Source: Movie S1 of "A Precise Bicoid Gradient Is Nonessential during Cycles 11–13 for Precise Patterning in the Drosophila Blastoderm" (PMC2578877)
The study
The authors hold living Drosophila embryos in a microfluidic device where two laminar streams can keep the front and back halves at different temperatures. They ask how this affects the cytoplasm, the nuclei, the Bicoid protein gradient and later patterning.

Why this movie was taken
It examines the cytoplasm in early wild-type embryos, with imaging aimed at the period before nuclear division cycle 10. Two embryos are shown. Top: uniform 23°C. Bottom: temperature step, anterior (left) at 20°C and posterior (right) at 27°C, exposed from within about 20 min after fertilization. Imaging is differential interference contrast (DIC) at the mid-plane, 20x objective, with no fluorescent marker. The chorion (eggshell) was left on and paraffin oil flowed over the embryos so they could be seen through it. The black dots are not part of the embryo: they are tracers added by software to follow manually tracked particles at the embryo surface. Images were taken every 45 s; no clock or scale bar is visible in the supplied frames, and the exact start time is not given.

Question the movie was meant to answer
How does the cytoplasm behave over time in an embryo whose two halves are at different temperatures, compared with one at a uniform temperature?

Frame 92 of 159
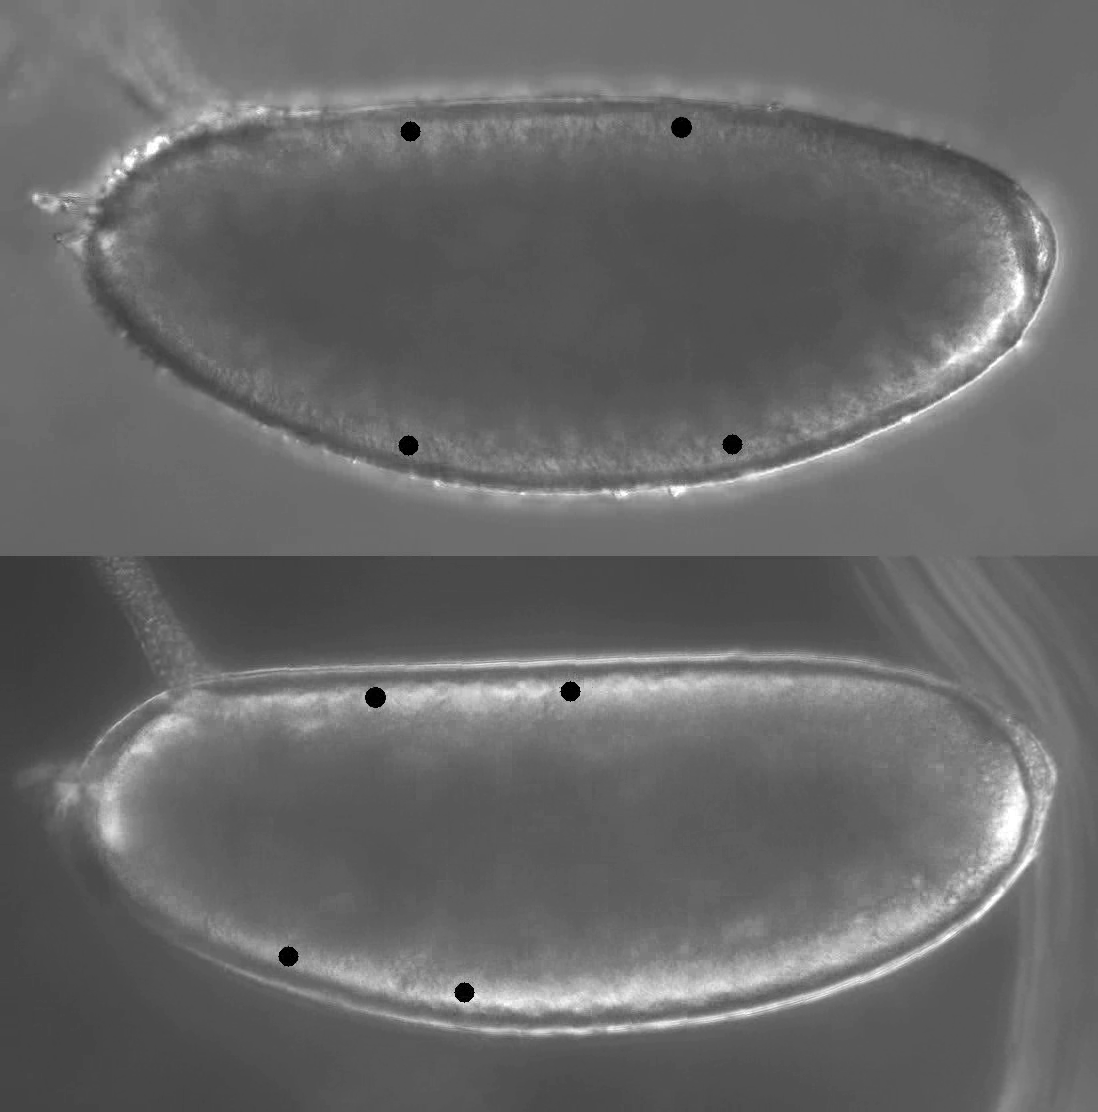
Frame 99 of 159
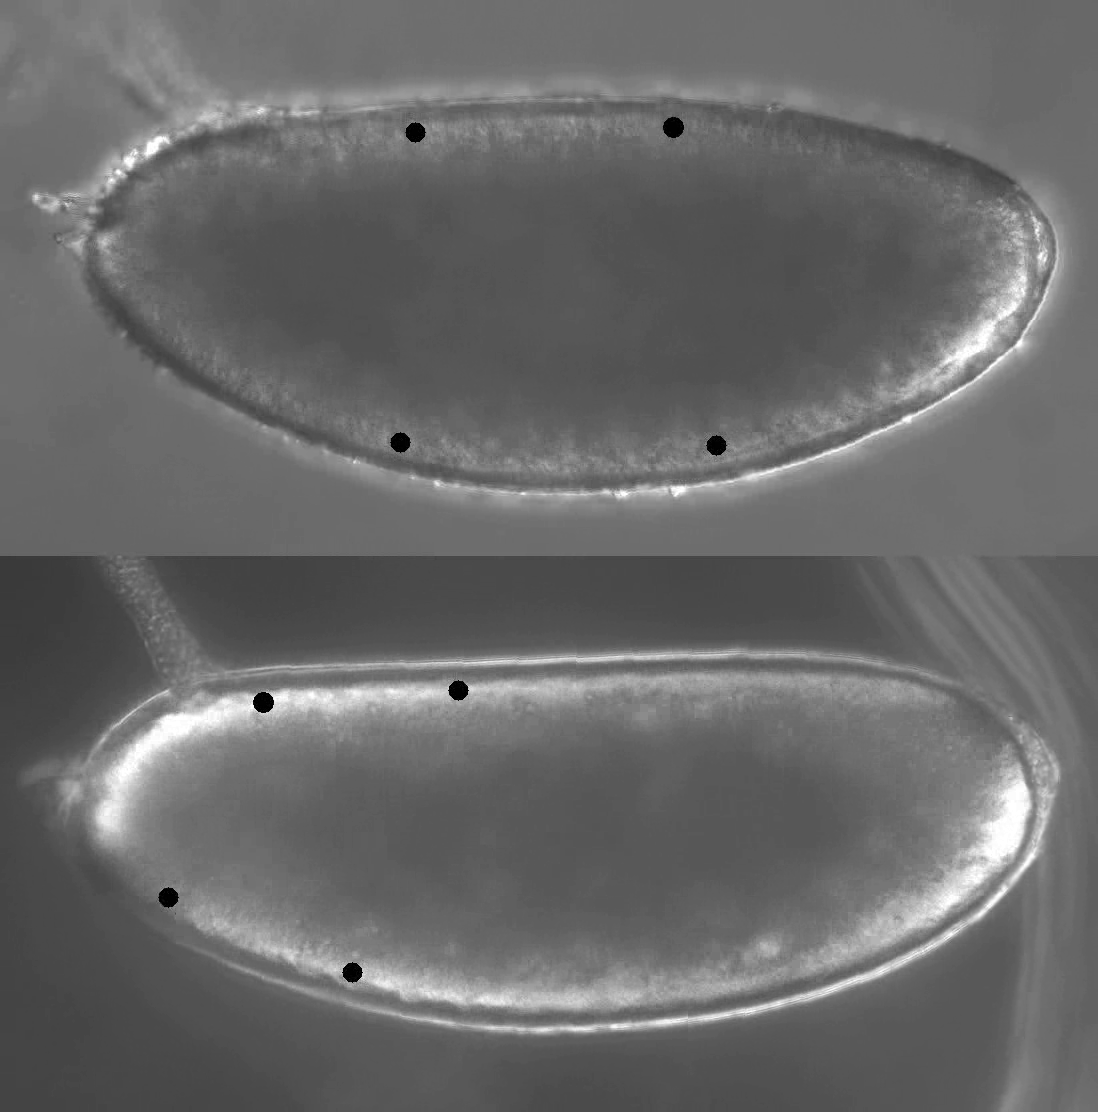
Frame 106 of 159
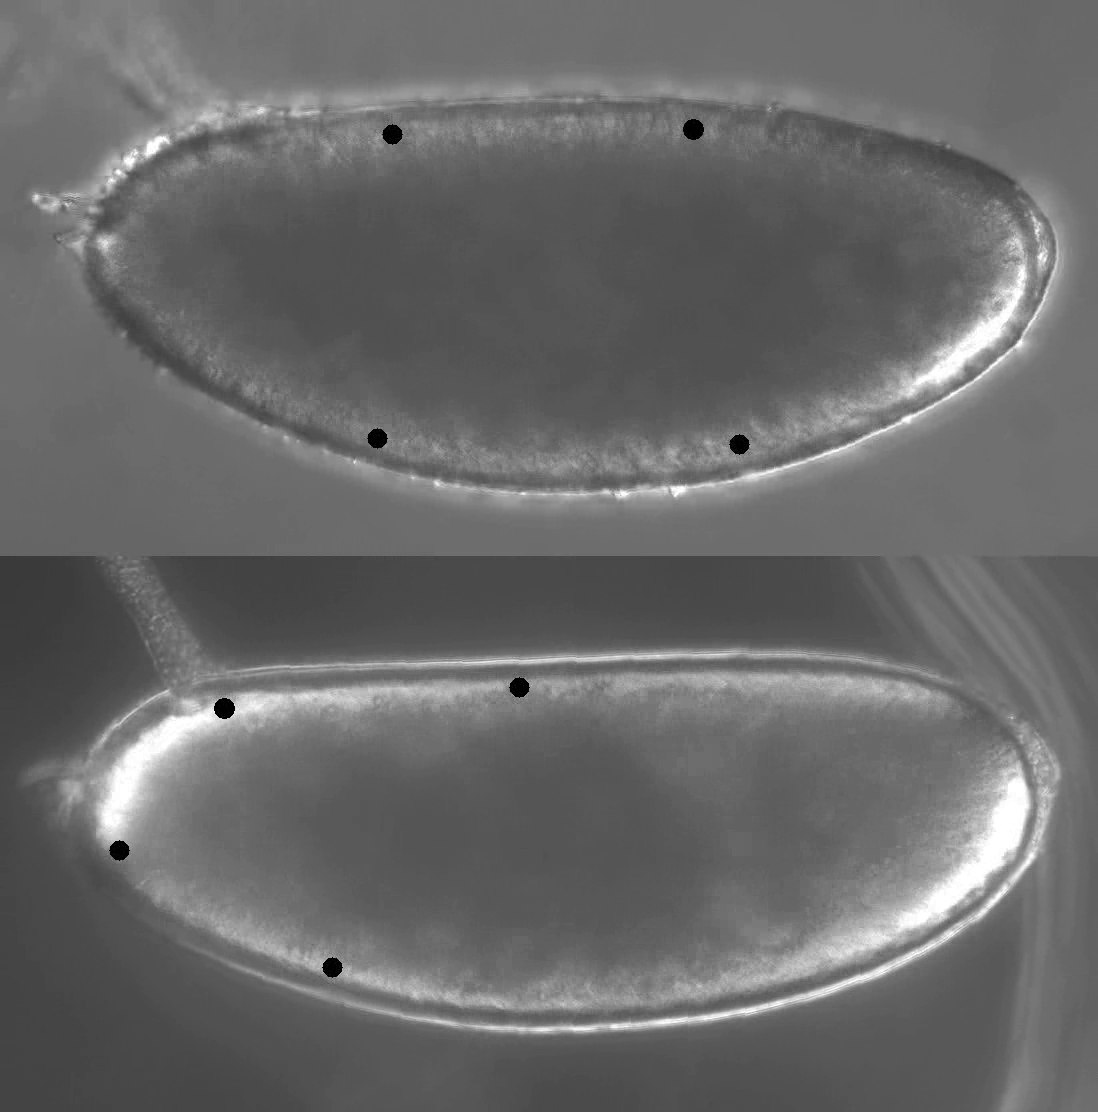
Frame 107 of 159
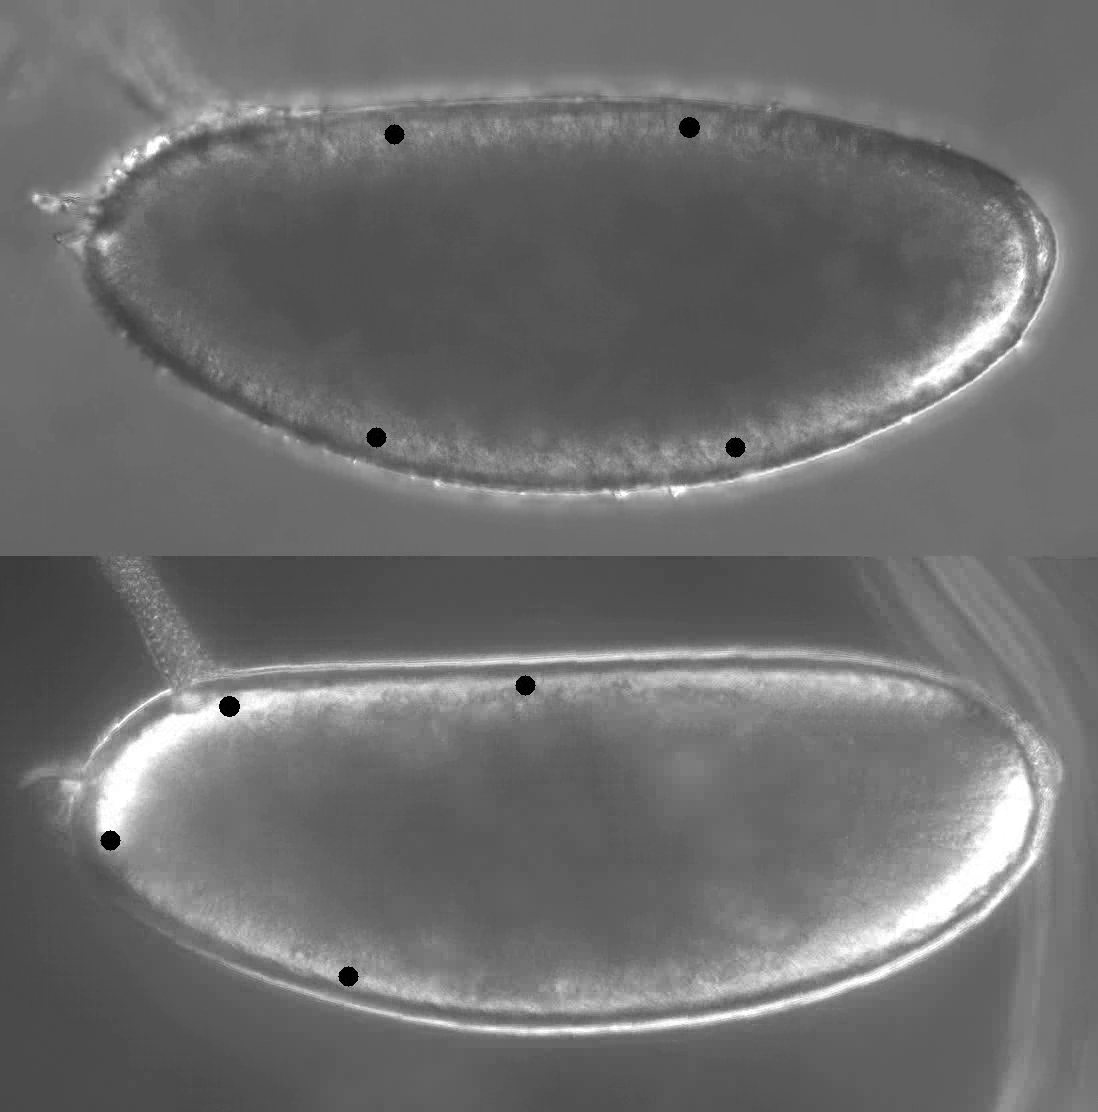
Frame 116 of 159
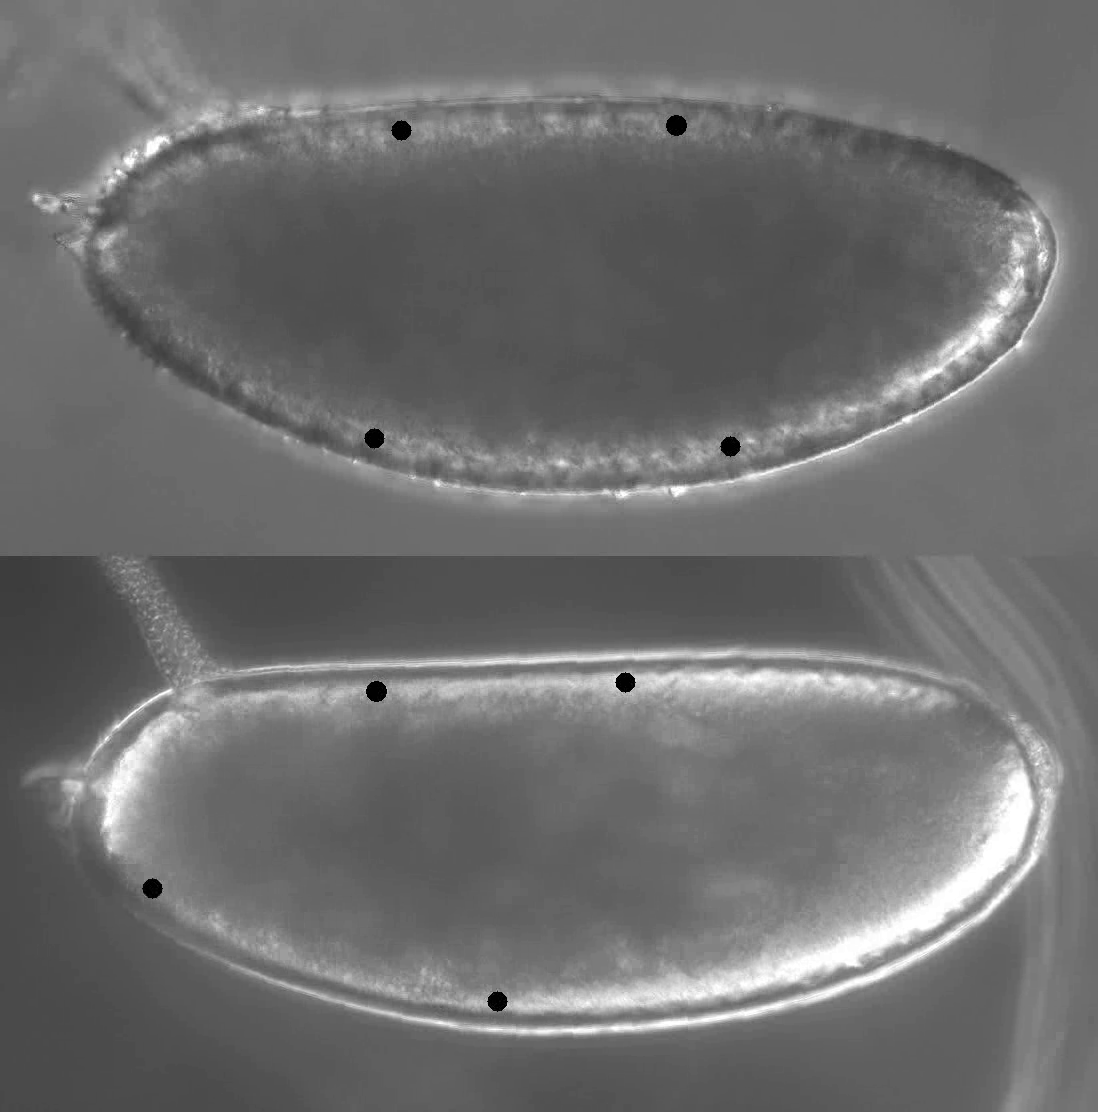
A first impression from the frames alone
Pale islands and haze appear in the yolk only in the sloshing embryo. Seen: before about frame 85 the stepped yolk is fairly uniform and dark. From about frames 91-104 cloudy pale patches appear near the posteroventral yolk margin. They become several distinct interior islands by frames 107-125 and lie on both sides of mid-embryo by 140-159, while the edge between posterior yolk and peripheral cytoplasm blurs. The 23°C embryo keeps a darker, more uniform yolk with a comparatively sharp margin. Inference: repeated reversing flow with phase-shifted halves may fold yolk-poor cytoplasm into the yolk, that is, stir it instead of simply reversing. The islands could also be clusters of nuclei with surrounding cytoplasm held back in the interior. The notes use the patches as flow markers but do not ask what they are. Stirring could matter for spreading nuclei or maternal factors.

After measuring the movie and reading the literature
Pale patches appear in a sloshing embryo's yolk
In the one fly embryo filmed with its two halves at different temperatures, pale patches appeared in the dark yolk after roughly half an hour of filming and were carried back and forth with the flow, but the movie cannot show what they are or what made them.

A Drosophila embryo held cool in front and warm behind sloshes its contents back and forth. The first reader saw pale patches appear in its yolk late in the movie. They are there, in 1 of 1 stepped embryo and not in the one 23°C embryo. Normalised yolk contrast in the warm half stays below 0.020 until frame 100, reaches 0.026 by 106 and 0.038 by 151; the 23°C embryo stays at or below 0.018 in that region. By one threshold, patches go from none to a mean of 3.9 per frame in the last 14 frames, against 0.1. The anterior change is hardly above control.

What made them is untested. No marker, z-stack, uniform 27°C embryo or second stepped embryo exists here, and the other movies do not show yolk.

Artefact is not fully excluded. The panel brightens at 106/107, background included, and the patch count becomes non-zero exactly at 107. But contrast was rising before the jump and hardly changed across it, and patches then move with the yolk. Slow focal drift or rolling remains possible.

Does the flow stir? The evidence is mixed. The posterior reversed before the anterior in 11 of 11 reversals, so strokes are not mirror images, and net displacement per cycle exceeded the 23°C embryo's in 3 of 4 cycles. A pale front seems to come from the posterior at about 98-108. Against this, the posterior lead was there from the start and the first cycle drifted most, without patches. Late patterns still return after a cycle better than after half a cycle (2 of 2 starts); only 94-128 failed, across the optical jump; and early recurrence was seen in 1 of 2 starts. Followed back from frame 118, 1 of 8 patches reached the posterior end, 2 were lost heading there and 5 led elsewhere in or beside the yolk; most patches at 145 were already inside at 118.

Carrying of pale, presumably yolk-poor cytoplasm by imperfectly reversing flow is the best reading, at about 0.4. Interior nuclei with their cytoplasm are a close rival.

The authors already proposed irreversible mixing, from fixed Bicoid staining. The passages and figures read describe no patches. Figure 1B, the only figure of this experiment, ends at 95 min; by eye its panels match frames 1 and 96, so the patches begin just afterwards. Nine searches found no closer report. What remains is a real structure, undescribed in what was read, from one embryo.

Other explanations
Probabilities overlap, because 1, 3 and 4 can coexist with flow.
1. Energids or yolk nuclei held back in the interior: 0.3. For: patch size about 30-60 original pixels (eyeballed; about 15-30 µm if the egg is about 500 µm); timing near cortical migration (inference); 5 of 8 patches traced to within the yolk or its margins, as expected if material was already there. Against: broad front and AP streaks at 150-159. Untested: no nuclear marker.
2. Focus or illumination change, slow z-drift or rolling exposing other planes: 0.2. For: optical jumps; threshold crossing at 107; the recurrence failure spans the same jump. Against: contrast rose before 107 and patches move continuously with the yolk.
3. Damage or failing development of this embryo: 0.15. For: the paper reports low viability of stepped embryos imaged confocally from fertilisation; fate of this embryo not given. Against: flow stays cyclic to the end.
4. A 27°C effect without sloshing: 0.1. No control exists.

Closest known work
Nearest opened: PMC2578877 (source). Same embryo and the same claim that oscillating flow mixes partly irreversibly, argued from fixed Bicoid staining. Left as new: the pale yolk patches, their onset at about frames 101-106, and the posterior lead of yolk reversals (11 of 11, one embryo).
PMC10645513 (opened by keyword): model of cortex-driven flow that spreads nuclei in normal Drosophila embryos, cycles 4-6; differs in having no temperature step, and the passages seen do not treat yolk islands.
PMC9259616 (abstract only): mentions pulsed flows coupled to synchronous divisions in Drosophila.
PMC13622435 (abstract only): travelling waves and transport in oocyte streaming; different stage.
Nine searches found no report of pale yolk islands in a thermally split embryo; literature outside open PubMed Central was not searched.

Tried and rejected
- 'Sloshing stops reversing': withdrawn. The pattern still recurs above half-cycle in 2 of 2 late starts, and the single failure (94-128) spans the 106/107 jump.
- 'Pale material injected once per cycle': withdrawn. Back-tracking from 145 leads mostly to patches already inside at 118.
- The posteroventral spot as seed: not shown.
- The 106/107 jump as sole cause: unlikely, since normalised contrast rose before it.
- Net drift as sole cause: the first cycle drifted most and made no islands.
- First contrast mask caught the cortex, replaced by tight yolk masks; one script returned nothing; dense optical flow was noisy, and only smoothed reversals were used.
- The 23°C embryo gives 5-13 px apparent net displacement per cycle, which is the floor for that measure (real motion plus tracking error); its early pattern correlation is also low (about 0.45-0.8), so absolute early correlations are not a clean control.

